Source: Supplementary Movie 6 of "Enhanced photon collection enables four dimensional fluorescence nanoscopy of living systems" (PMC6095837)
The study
The authors build a super-resolution microscope that uses patterned light to switch reversibly switchable fluorescent proteins on and off and read them out, and test it on living cells and tissues.

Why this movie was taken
It is one of several time lapses of living cells. It appears to show cultured rat hippocampal neurons (from embryonic day 18), with dendrites and the protrusions on them (the paper describes dendritic spines and dendritic filopodia). One colour, shown as black to blue to white, reports an actin label: most likely LifeAct, which binds actin, fused to the switchable protein DronpaM159T. The movie's own caption does not give the label or the age of the culture; a LifeAct-rsEGFP2 label in a younger neuron is possible. No drug treatment is mentioned. Single panel, 19 frames, with the frame number printed at top left. The matching figure gives 3.4 s to acquire each frame, but no clock is printed and the interval is not certain. Scale bar 5 µm.

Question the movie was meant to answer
Does the actin label in dendrites and their protrusions change in shape, position or brightness over successive frames, and if so where?

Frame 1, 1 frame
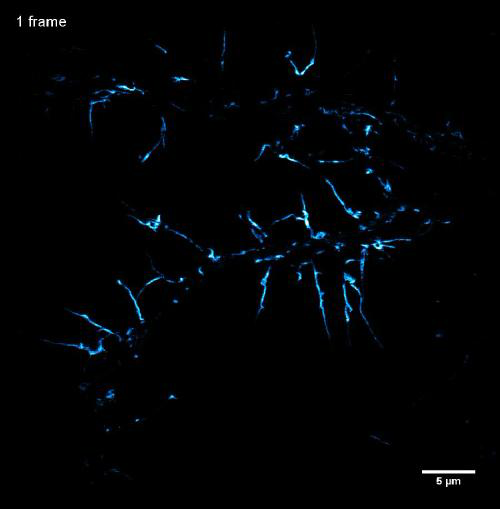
These neurons concentrate their filamentous actin in thin protrusions along the dendrites, while the shafts hold only scattered short patches. The label is most likely LifeAct, which binds actin filaments, so its signal reports where filaments are dense and leaves the membrane and most of the cytoplasm unseen. One dendrite probably crosses the middle of the field and another runs above it, each inferred from rows of patches with protrusions rising from them.

Many protrusions are long, slender and headless, about 4 to 7 µm, which fits dendritic filopodia better than mature mushroom spines. Several carry side branches or brighter knots along their length or near the base, most clearly on the protrusions flanking the central dendrite. In other neurons such sites often hold branched, Arp2/3-nucleated networks, while filopodia extend by polymerization at the tip and shorten when retrograde flow and disassembly win. They are thought to search for axon partners, and some become spines. The compact clumps beside the shafts could be spine heads, filopodial bases or protrusions seen end-on.

This arbor therefore looks exploratory and probably fairly immature. A single frame cannot show which filopodia are growing, retracting or stable; later frames test whether tips, knots and branches remodel, and where.

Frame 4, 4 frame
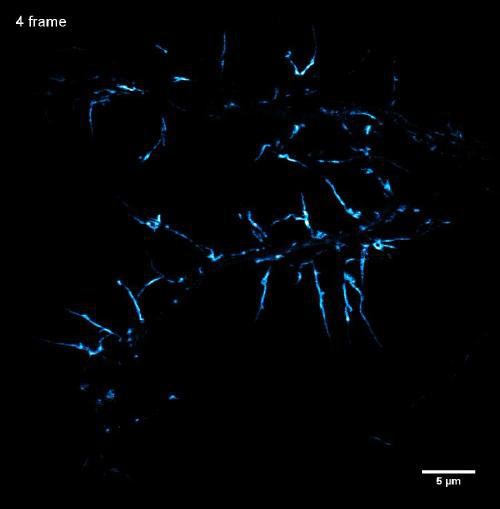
Actin is being rearranged mainly in the compact clumps, while the long filopodia hold their form. Their tips, kinks and side branches keep nearly the same places, with no clear net growth or retraction. If frames are about 3.4 s apart, this spans only some 10 s. Filopodia elsewhere often move about a micrometre per minute or less, so stillness here does not mean they are stable.

The clump at the foot of the branched protrusion above the central dendrite loosens from a compact mass into a more ragged one. Another, between the two dendrites, stretches into a short streak over successive frames. Fast filament turnover, perhaps with Arp2/3 branching and cofilin severing, could reshape such patches without moving the filopodia.

Faint actin also becomes more continuous along the central shaft, supporting the inferred dendrite there. That could be filament redistribution, but a slight focus shift would do the same, so I would not call it assembly yet.

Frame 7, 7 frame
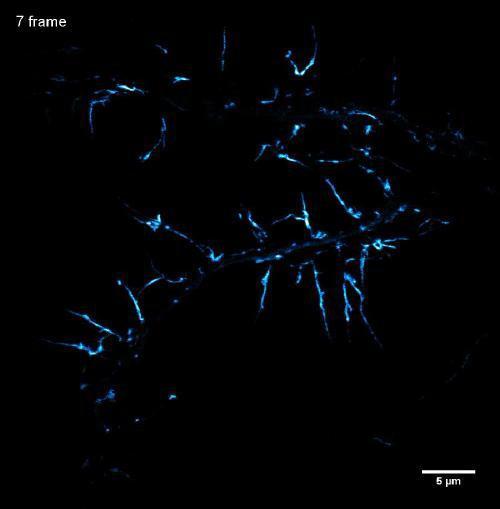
Actin keeps turning over in the short patches while the long filopodia stay put. Their tips, bends and knots hardly move, so each actin core is stable, or assembly balances disassembly, over these few frames. The clump between the two dendrites changes most in shape: a compact patch becomes a slanted streak, pointing toward the brighter clump beside it. A small hooked protrusion under the central dendrite loses the curve of its end piece, which straightens.

Beside the upper dendrite, two separate patches join into one angled piece. The horizontal arm about doubles in brightness and reaches the vertical arm, which stays about as bright as before. A gain confined to one arm fits local filament assembly better than a change of focus, although that arm could be tilting into the focal plane; fluorescence alone cannot separate these.

Actin along the central shaft becomes more continuous, so the dendrite now reads as an unbroken process curving toward the lower-left filopodia. This firmly supports the inferred shaft. A faint distant process also becomes more visible while filopodial cores beside the central dendrite dim slightly, so focus moving toward the shafts probably explains at least part of it, rather than new assembly.

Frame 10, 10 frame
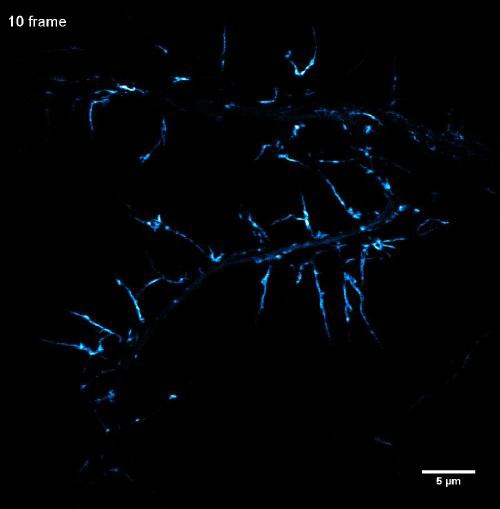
The dendrite shafts, more than the protrusions, account for what is new, and probably because they are coming into focus. Actin now traces the central dendrite as fine lengthwise strands, which carry it up around a bend near its right end and on toward the lower-left filopodia, and the upper dendrite's shaft emerges too. Both shafts gain while several filopodial cores near the central dendrite dim, which fits a focal plane moving toward the thicker shafts better than coordinated assembly. The strands probably belong to cortical and longitudinal shaft actin, much sparser than filopodial actin.

Most long filopodia keep their shape. One above the central dendrite gains a faint tip, about 1 µm, pointing at the end of a neighbouring streak. That would be fast growth if frames are 3.4 s apart but ordinary if the interval is longer, so growth and a tip entering focus both remain possible; contact is unproven. In the opposite direction, the upper spike on the small actin ring beside the central dendrite's right end has shortened steadily, by about 0.6 µm since the start. That could be retraction, loss of filaments at the tip, or tilting out of focus.

The bright clump beside the slanted streak loses its pointed outline and becomes rounder and more head-like. The hooked protrusion's end piece stays straight and slanted, so its reshaping was a lasting change.

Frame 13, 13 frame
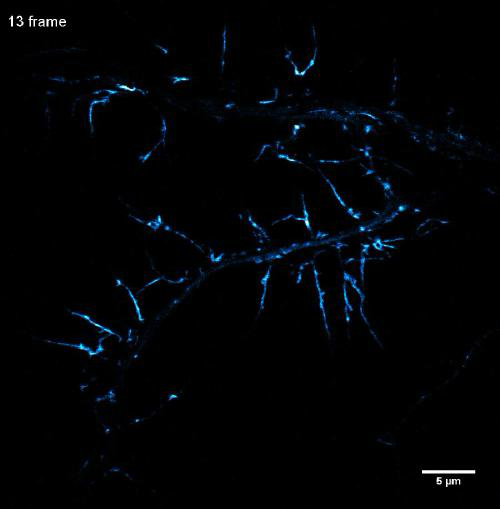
Most filopodia still hold their length, bends and branches, so their actin cores look stable or balanced in turnover, but a few tips are changing. The branched protrusion above the central dendrite loses signal along its outer half-micrometre or more, while the ring's upper spike keeps shortening. The upright lower-left filopodium instead begins to swell at its tip. Tips changing in opposite directions suggest local actin gain and loss, although a tilting protrusion would look similar. The bright curved strand along the upper dendrite's shaft also dims by about a fifth, against the shaft's own gain.

Sparse actin keeps emerging along existing processes. The central shaft fills in further around both bends, and the distant process becomes a thin, beaded line. Gains in such separate neurites still point to focal drift, although the central shaft's patches may also be remodelling.

The faint tip above the central dendrite persists and now nearly meets the neighbouring streak. This is better read as one long, thinly filled protrusion, or two touching, than as new growth. Below the lower-left filopodia, a faint strand likewise begins to link two isolated spots, so some "patches" are probably dense stretches of a longer filament-poor process.

The ring keeps its open centre and radiating spikes. It could be a spine head or filopodial base with an actin-poor centre, but its lasting shape argues against a passing fluctuation.

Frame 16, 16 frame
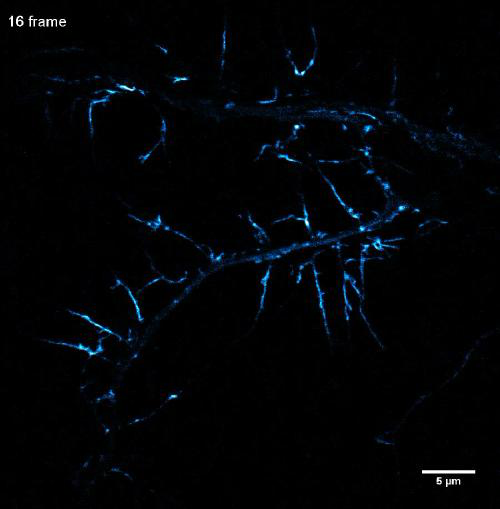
One filopodium now sends out a side branch. The swollen tip of the upright lower-left filopodium becomes a short spur, which lengthens frame by frame to about 1 µm while the parent shaft stays in place. A stepwise extension from a fixed tip is good evidence for local actin assembly or an actin-filled protrusion pushing out, though a branch swinging into focus would look alike. In other neurons, dendritic filopodia carry Arp2/3 along their length and at their tips, which could seed such branches (PMC9998662).

Elsewhere tips lose actin. The outer micrometre or so of the branched protrusion above the central dendrite fades, leaving only a faint distal trace, and the end knob of the V-shaped protrusion above the upper dendrite dims. Most other filopodial cores hold their shape and position.

Sparse actin also shows at more ends. A filopodium below the central dendrite gains a faint curved tail, and the two spots below the lower-left filopodia join into one strand, supporting the earlier reading. Both dendrite shafts and the distant process, now a nearly continuous line, fill in as well. Focal drift probably explains most of this, but empty background also grows grainier, so a change in display scaling may exaggerate faint structures.

The faint bridge above the central dendrite thins and its gap reopens, so contact there is less certain than I suggested. The small loop beyond the dendrite's right end loses part of its outline. The spiked ring persists.

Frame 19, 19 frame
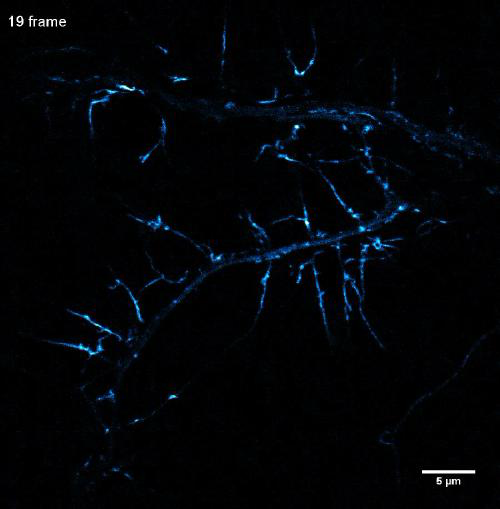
Most filopodial cores end the movie nearly where they began, with bends, branches and the spiked ring in place, so their actin is stable or balanced in turnover. The exceptions are a few tips. The new side branch on the upright lower-left filopodium reaches about 1.3 µm and then holds, which makes it a lasting structure rather than a flicker. The ring's upper spike is now almost 1 µm shorter than at the start, and the branched protrusion's outer end stays depleted, with only a thin trace running on beyond it.

The faint tail on the protrusion below the central dendrite extends further, curves away and nearly meets the strand beneath the lower-left filopodia. Together they would span some 20 µm, unusually long for a filopodium, so this may be one thin neurite, perhaps an axon, or two processes touching. The tail is more likely emerging into view than growing, as the distant process and both shafts also sharpen and background grain keeps rising.

The faint bridge above the central dendrite closes again, so last frame's gap was probably fluctuation in weak signal; contact is still unproven. The curved strand along the upper dendrite's shaft shows no clear further change, but it stands out less as the sparse actin around it fills in.

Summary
These neurons hold dense actin in long, mostly headless protrusions that resemble dendritic filopodia, with sparser filaments in the dendrite shafts. The 19 frames span about a minute if taken back to back at 3.4 s. They would span about three minutes at the 10 s spacing apparently printed on the paper's Supplementary Movie 7, a similar neurite time lapse. Most filopodial cores kept their length, bends and branches, so they are stable, or assembly balances retrograde flow and disassembly.

A few tips changed. The upright lower-left filopodium grew a side branch of about 1.3 µm between frames 12 and 17, which lasted. The spiked ring's upper spike shortened steadily by almost 1 µm, and the branched protrusion above the central dendrite lost bright actin from its outer micrometre after frame 10.

Shorter structures also changed. By frame 7, the clump between the dendrites had stretched into a streak, the hooked protrusion's end piece had straightened for good, and one arm beside the upper dendrite had brightened and joined another into a lasting angled piece.

Shaft actin rose gradually from the first frames, and displayed shaft brightness more than doubled while many filopodial cores near the central dendrite dimmed by about a quarter. I attribute this mainly to focal drift toward the shafts. Background grain rises from frame 14, so bleaching with display rescaling may add to it, but a uniform brightness gain alone would not dim the cores. The arbor looks exploratory and probably immature, and no clear spine formation was seen.

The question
The movie answers this partly. Actin changes in shape locally: frames 1 and 7 show the streak, the hook and the angled piece being rearranged. Position changes little along most filopodia, since frames 1 and 19 nearly superimpose, except at a few tips: the lower-left side branch (frames 12 to 17) and the ring's upper spike (frames 1 to 19). Apparent brightness changes most in the shafts, the distant process and the faint distal ends, as frames 1, 10 and 19 show. A curved strand on the upper shaft brightens to frames 7–9, dims by frame 14, and then shows no sustained trend.

The movie does not show whether the broad brightness changes are biological. Gains across separate neurites suggest a focus or display effect. The local changes at the side branch and angled piece are better candidates for real actin assembly, but the uncertain frame interval prevents reliable rates.

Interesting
1. Actin links the upper dendrite to the central dendrite's right end through a chain of patches, scattered in frame 1 and nearly continuous by frame 19. The central dendrite may be a branch, or a thin process may bridge the two. I am moderately sure of the alignment but not of continuity. A membrane or cytosolic fill imaged in 3D would decide.

2. The spiked ring beside the central dendrite persists with an open centre to the last frame, although its rim dims. It could be a spine head or a filopodial base with an actin-poor centre. I am fairly sure it lasts and unsure of its identity. PSD-95 and Arp2/3 labelling, plus FRAP of labelled actin, would help.

3. Individual tips behave differently at the same time. The lower-left filopodium gains a side branch while the ring's spike shortens, the branched protrusion's end fades, and the end knob of the V-shaped protrusion above the upper dendrite loses about two thirds of its peak brightness between frames 7 and 19. Each tip may control its own assembly and disassembly, or some may tilt through the focal plane. I am fairly sure of the changes and unsure of the cause. Volumetric imaging with a membrane marker, with and without jasplakinolide, would test this.

